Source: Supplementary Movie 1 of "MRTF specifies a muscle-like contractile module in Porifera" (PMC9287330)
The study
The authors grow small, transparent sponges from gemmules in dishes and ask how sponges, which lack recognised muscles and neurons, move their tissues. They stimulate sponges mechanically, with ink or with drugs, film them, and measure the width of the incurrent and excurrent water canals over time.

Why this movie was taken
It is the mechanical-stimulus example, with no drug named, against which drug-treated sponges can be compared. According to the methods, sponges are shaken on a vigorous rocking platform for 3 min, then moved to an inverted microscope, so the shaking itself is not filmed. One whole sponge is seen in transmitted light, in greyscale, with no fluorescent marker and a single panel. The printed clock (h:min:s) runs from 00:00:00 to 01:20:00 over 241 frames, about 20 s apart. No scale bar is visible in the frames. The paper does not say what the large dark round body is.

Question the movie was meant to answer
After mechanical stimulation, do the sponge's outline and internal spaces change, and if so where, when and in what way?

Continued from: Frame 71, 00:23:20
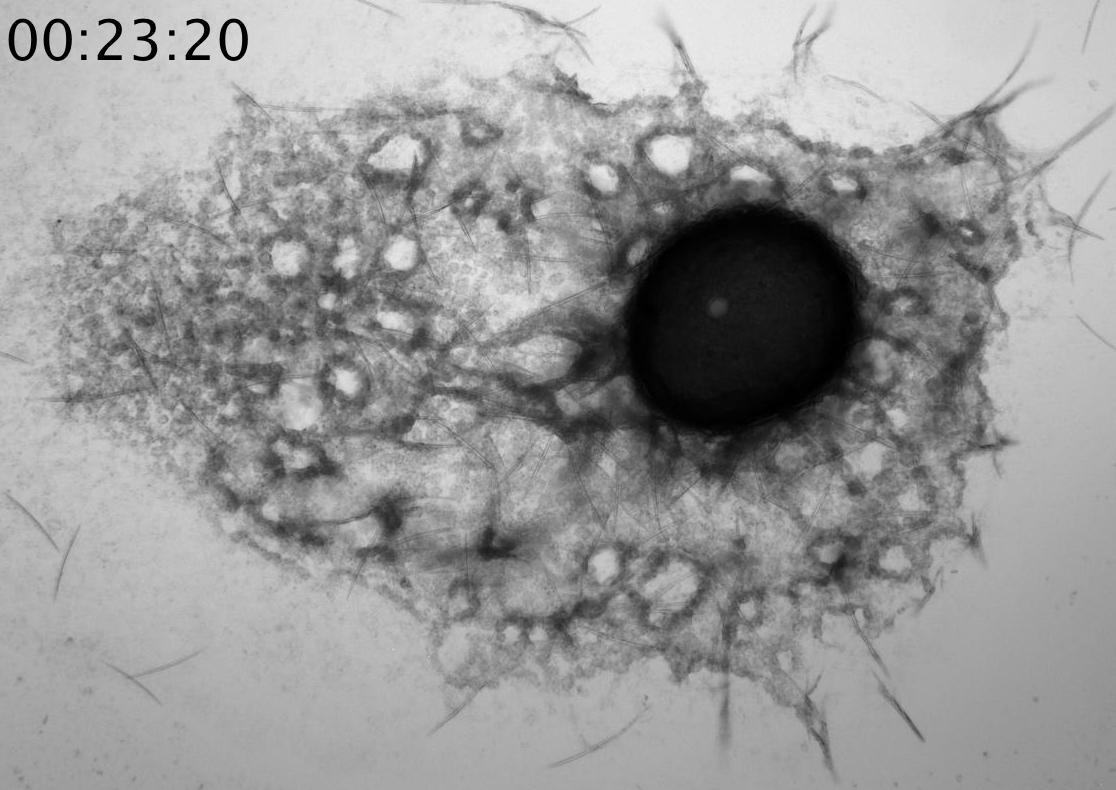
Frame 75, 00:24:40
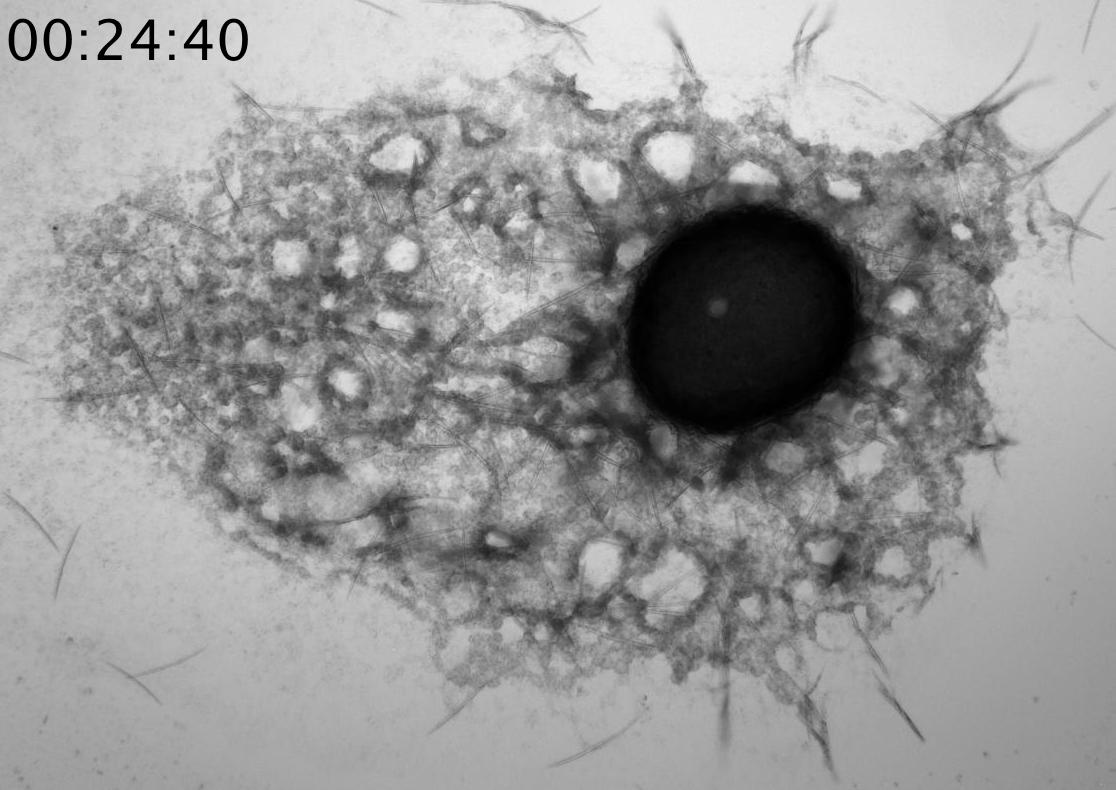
The relaxation phase now crosses into mid-body, while contraction persists at its leading edge in the far half. The dense patch near the lower edge, shut through 23:20, shows a slit by 24:00 and a clear pore by 24:40, and pale centres in the upper patch enlarge over the same period. Around the sphere, lumens keep widening: the one on its upper flank becomes a clear oval, and two on the side facing the far margin clear from rings. Just inside the far half, the lower lumen closes almost completely to a dark cluster, while several inner lumens scarcely change. Relaxation thus seems to follow contraction in the same direction, probably as local pinacocytes release tension in turn.

Beside the sphere, the veiled compartments in the cord shrink or become covered by granular tissue as the clear canals refill. This reciprocity supports two sets of spaces exchanging volume, although direct flow between them is not visible. The outline barely changes.

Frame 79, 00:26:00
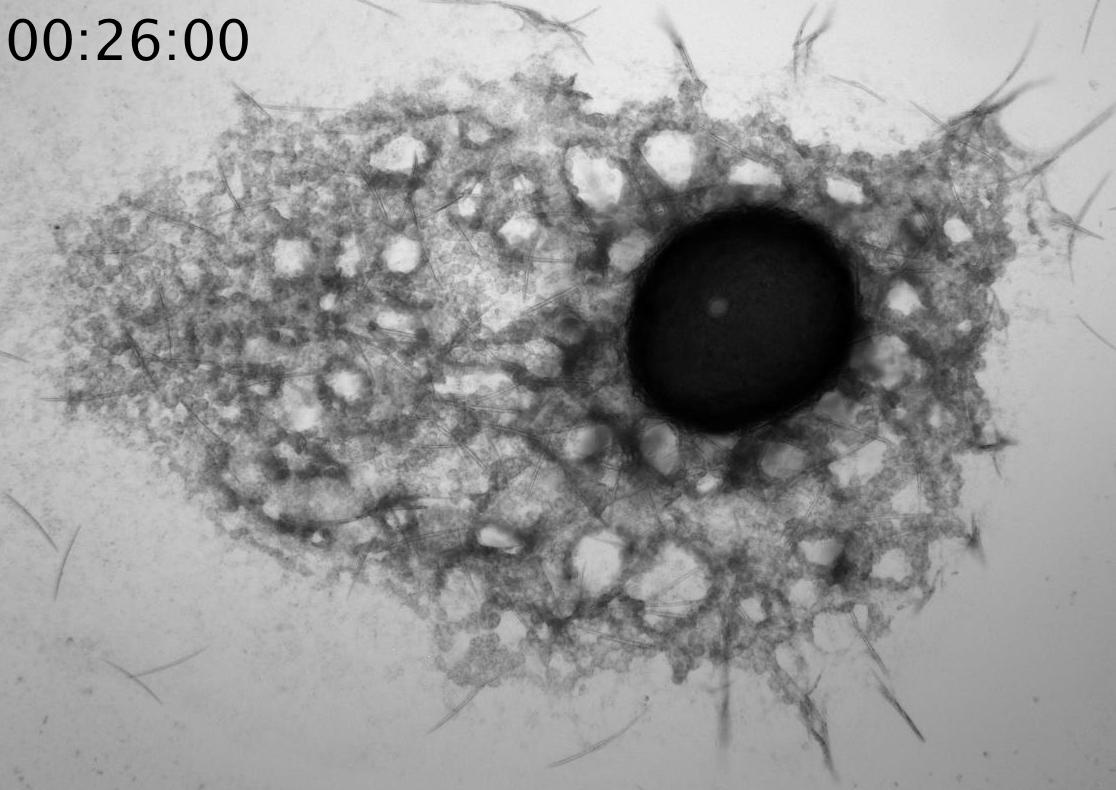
The relaxation phase now reaches the dense tissue around the sphere's lower and mid-body flanks, where canals that shut later than those above the sphere refill. Two spaces under the sphere swell steadily from about 25:00 into smooth-walled, rounded lumens, a small pore clears between them and the next opening, and the outline of another appears faintly within the cord. These seem to be the rounded spaces that collapsed by 15:40, so their late reopening supports one canal class responding in sequence. Dark walls still separate them, perhaps mesohyl not yet fully respread.

In mid-body, the lower pore widens as its dark surround fades, and the upper patch gains a larger opening. The veiled compartment in the cord shrinks slightly, but a neighbouring pale slit becomes clearer, so volume exchange is not simply one-for-one.

Farther out, the lower cluster stays shut, although a dark knot nearer mid-body begins to loosen. Inner far-half lumens barely change, so contraction has largely spared them so far.

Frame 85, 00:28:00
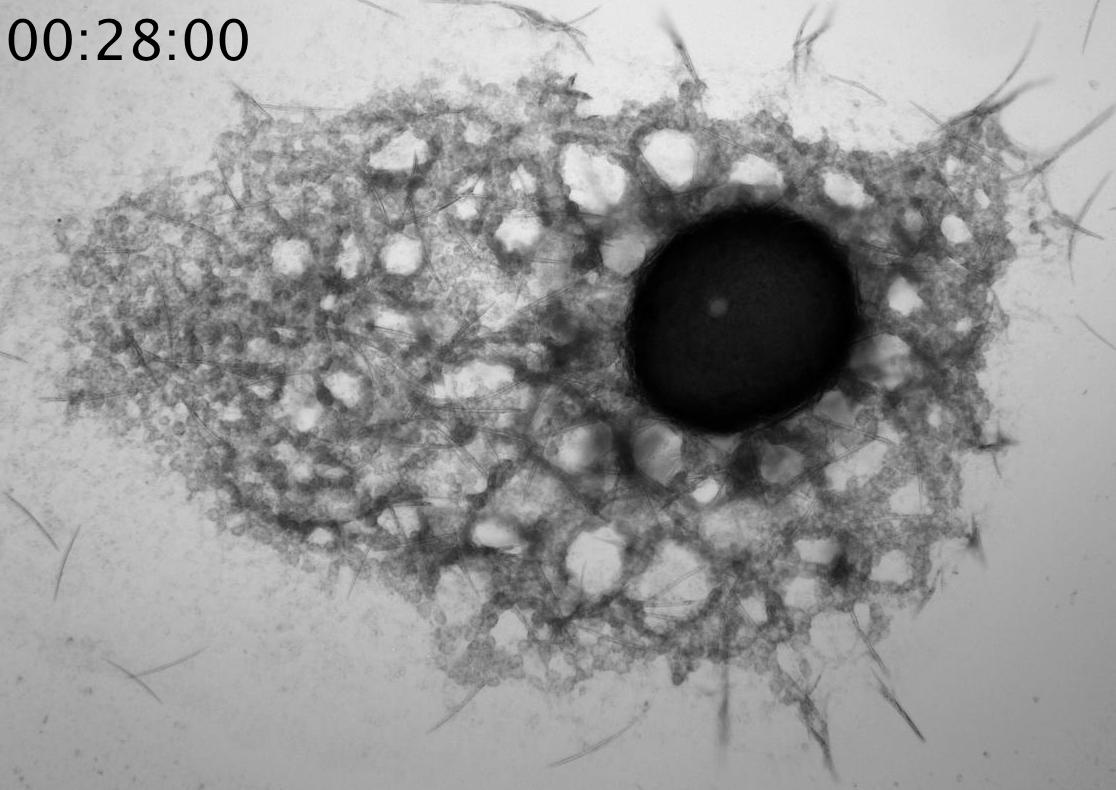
The relaxation phase now crosses into the lower edge of the far half, where contraction was still holding at 26:00. The dark knot nearer mid-body opens steadily into a clear lumen, the pore farther along the border widens slightly, and the dark tissue of the lower cluster loosens around small pale gaps. As this happens, the elongated veiled compartment beside them flattens and is covered by granular tissue. The same swap occurred earlier around the sphere, so its repetition here strengthens the idea of an inflated set of spaces emptying as another refills.

Under the sphere, the rounded lumens keep enlarging, and the space on its upper mid-body flank widens too, as pinacocytes there probably continue to lose tension. In the cord, a veiled compartment nearly disappears while the neighbouring slit broadens into a clear lumen, suggesting that these belong to different spaces. Inner far-half lumens barely change, and the outline holds, so water could be moving internally or leaving unseen.

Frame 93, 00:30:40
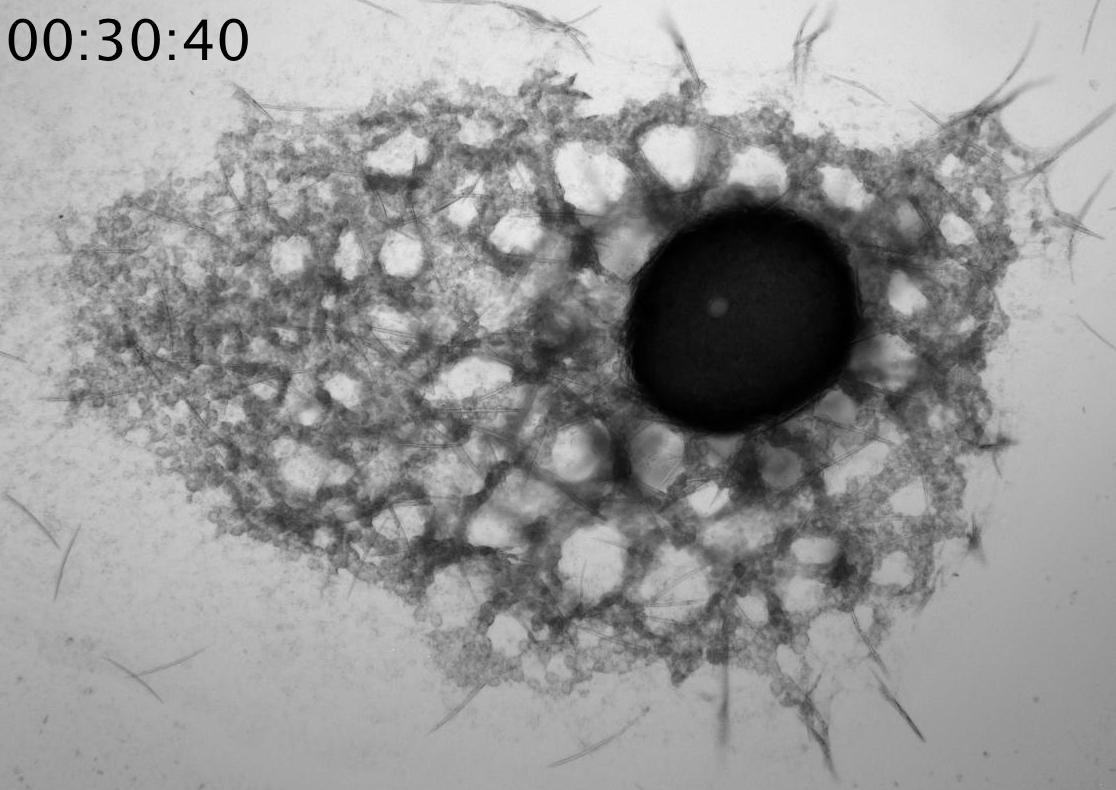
The relaxation phase now takes the last strongly contracted site along the lower far half. The cluster that was only loosening at 28:00 opens steadily: its pale gaps widen and join into one broad lumen, still thinly veiled by granular tissue. The neighbouring lumens toward mid-body widen too, so canals there refill in the same order in which they closed, probably as pinacocyte tension falls.

Around the sphere, refilling overshoots. Several lumens above and below it, and one on its outer flank, now have about 1.7 to 2 times the clear area they had in the first frame. Canals that were pinched shut have therefore become wider than before the contraction, probably because relaxed walls yield to returning water, or because this first frame was already partly contracted after shaking. The central elongated lumen and the upper mid-body ones also become fuller, and the rounded lumen beneath the sphere's mid-body flank gains a smoother, sharper edge. One rounded space farther along under the sphere shrinks instead.

The bright mid-body patch of stretched tissue dims as granular material thickens over it, consistent with the second set of spaces deflating. A pair of inner far-half lumens narrows slightly, perhaps a weak, late contraction. The outline remains nearly fixed.

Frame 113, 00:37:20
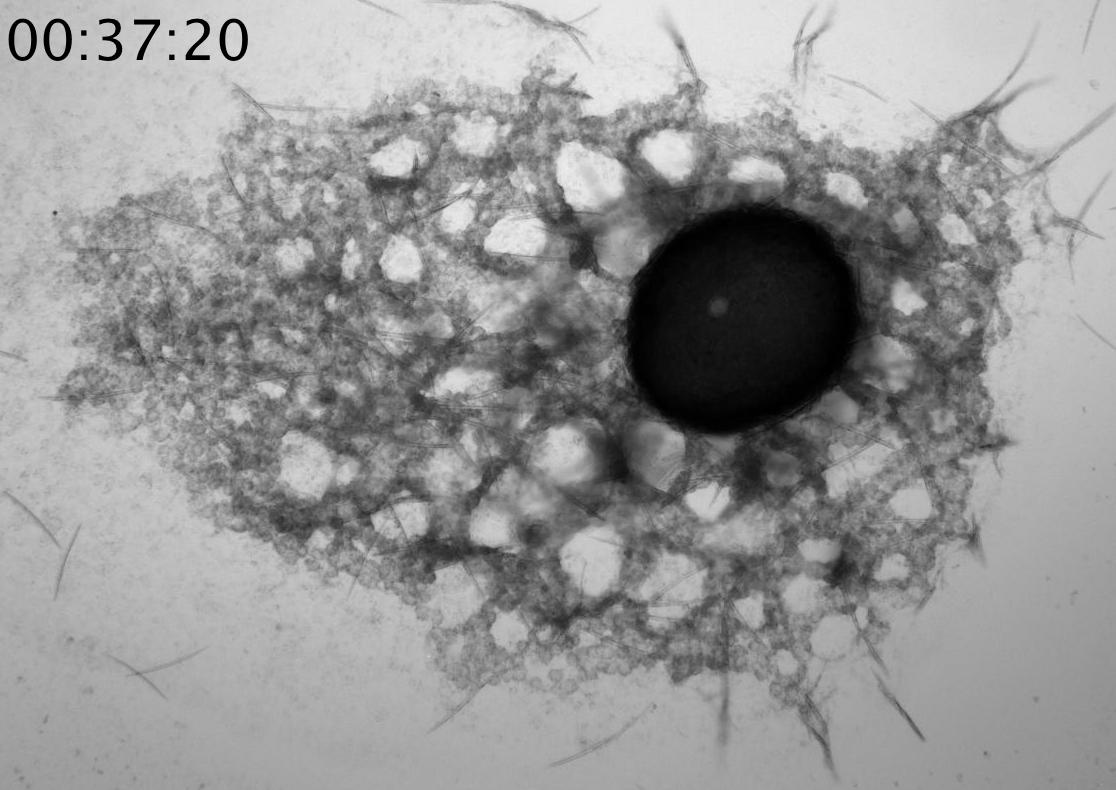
The sponge is now mostly settling after the main cycle, but its inner far half contracts weakly and late. These are the lumens the main contraction had largely spared: a small one shrinks from the start and is nearly closed by about 34:00, its neighbours narrow, and the elongated central lumen thins gradually, mainly after 34:00, as granular tissue advances over its lower edge. This supports the late contraction suspected at 30:40. It takes minutes rather than the single minute seen at mid-body, and no dense, branched patches form, so local pinacocytes are probably tightening only modestly.

Recovery continues nearby. The last strongly contracted site, along the lower far half, becomes a clearer, rounder lumen, and the rounded lumen beneath the sphere's mid-body flank broadens. Around the sphere the overshoot peaks at about 31 to 33 min and then recedes: by now lumens there have lost roughly 10 to 45% of their peak area, yet all remain at or above their size in the first frame. That fits a return toward resting volume, though renewed weak tension is possible. The overall outline holds, though the far tip looks a little more notched. A second body-wide wave is not evident.

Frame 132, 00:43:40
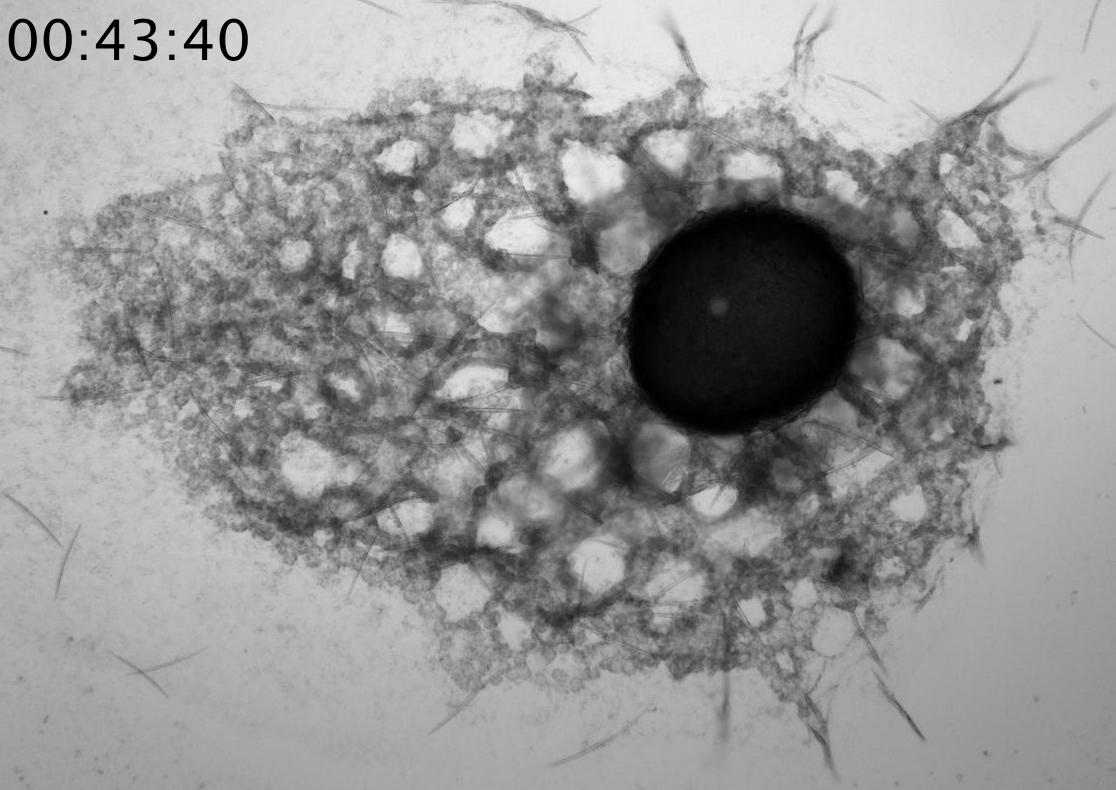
The late, weak contraction of the inner far half now reverses, while canals around the sphere narrow further. The central elongated lumen, thinned at 37:20, regains width gradually, mostly after 40:40, beneath a sharp, curved dark wall. A nearly closed small lumen beside it reopens over the same minutes, and the lower far-half lumen broadens toward its neighbour. Pinacocytes there are probably losing tension and letting water back in, so this closure was as reversible as the main one.

On the other side of the sphere, a small lumen toward the lower margin closes to a dark patch by about 40:40, and several near it and above the sphere shrink. Most have only come back to about the size they had in the first frame, so much of this narrowing is still the overshoot receding; the closed one and a lumen on the outer flank, now about half its first size, go beyond that. Meanwhile a veiled space on the sphere's outer flank becomes clearer. This could be a weak second contraction starting where the first began, or local readjustment; the nearly fixed outline does not distinguish them.

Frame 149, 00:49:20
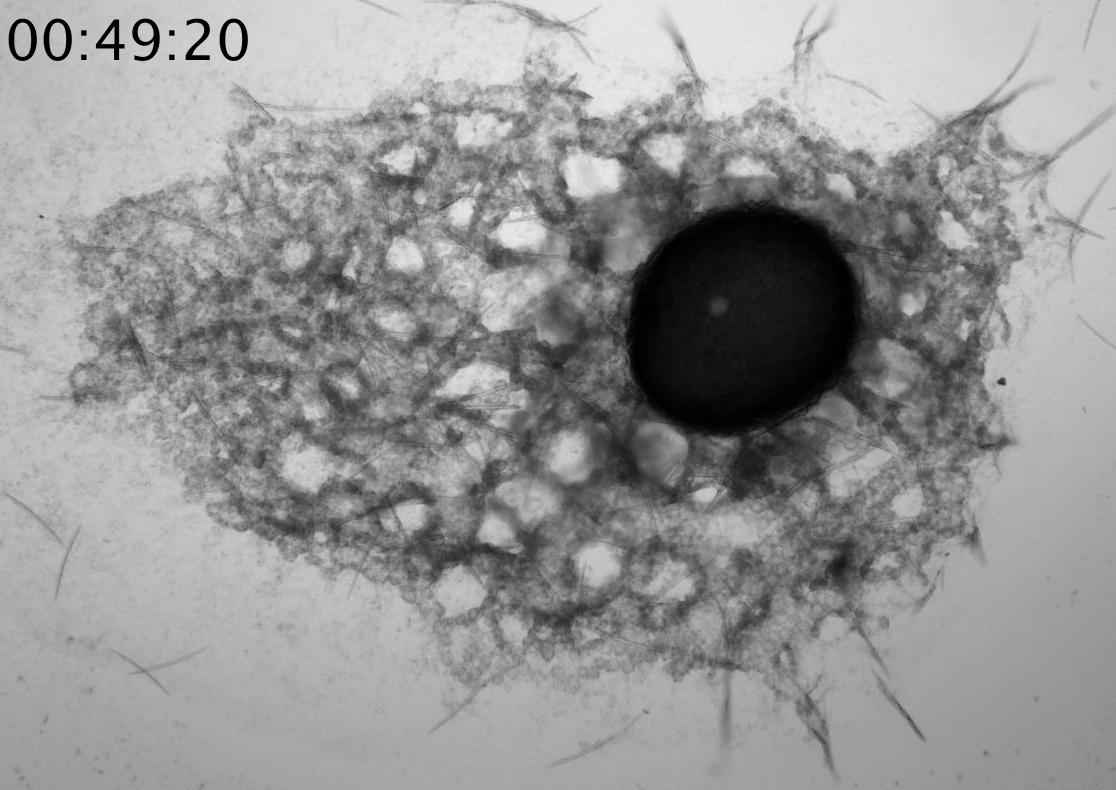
Canals around the sphere now narrow past their earlier resting size, so a slow second contraction there is more likely than a simple return from the overshoot. Several lumens above, below and on the outer flank of the sphere have about 40 to 70% less clear area than in the first frame, though the largest one above it is still slightly wider. Near the lower margin, one small lumen shrinks to a pinhole by about 46:40 and then closes, while its neighbours fade or narrow. The clear lumen directly under the sphere loses its opening steadily and is now a small, irregular gap. The lower far-half lumen, which had just broadened, becomes smaller and veiled, so narrowing is no longer confined to one side.

Meanwhile tissue below the sphere spreads into a paler, translucent band, and a veiled mid-body space becomes clearer, as if displaced water fills another set of spaces. This partly resembles the first cycle, but that one shut each canal within a few minutes and left dense, branched knots in smooth, thinned tissue; here narrowing has taken more than 15 minutes and few such knots form. Pinacocytes are probably tightening weakly. The rounded spaces beneath the sphere remain open. The nearly fixed outline again favours internal redistribution, though flow is not visible.

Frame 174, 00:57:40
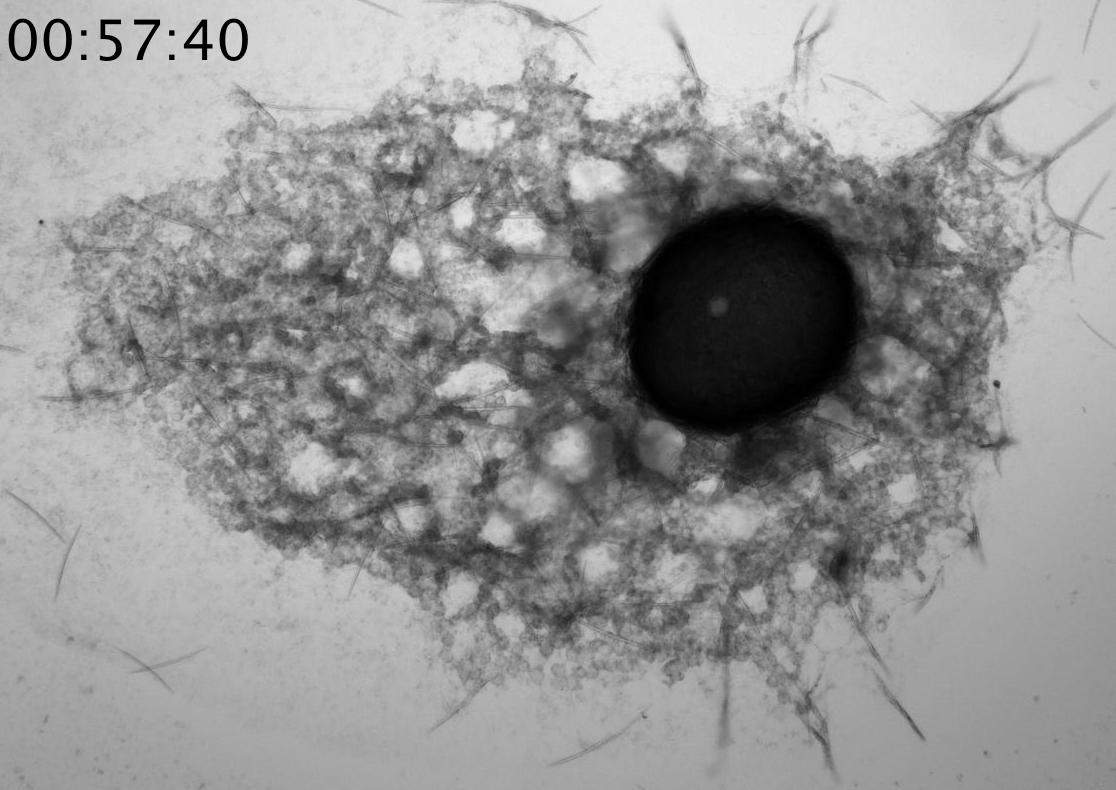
Narrowing around the sphere stays patchy and incomplete, while a new response begins at the opposite end of the body. Below the sphere, one clear lumen closes down to a veiled remnant by about 53:20, then partly reopens by 57:40. Small clear openings also appear along the lower margin from about 52:00 and enlarge, so that tissue is already recovering, probably as pinacocytes lose tension.

Meanwhile the wide lumen on the sphere's lower outer flank shrinks to a small gap, openings above the sphere and toward the outer margin dwindle, and one in the upper mid-body collapses to a dark patch. The large mid-body lumens and the rounded spaces beneath the sphere stay open. The narrowing noted at 49:20 has therefore not become another body-wide cycle; weak, staggered local contractions fit better there.

At the far tip, in the last minutes of the interval, granular tissue draws back from the edge and leaves a small, translucent space under a thin, smooth outer wall. The sphere-side border changed in the same way when the first contraction started, so a separate contraction may be starting at this end. The translucent band below the sphere persists, and the outline remains nearly fixed.

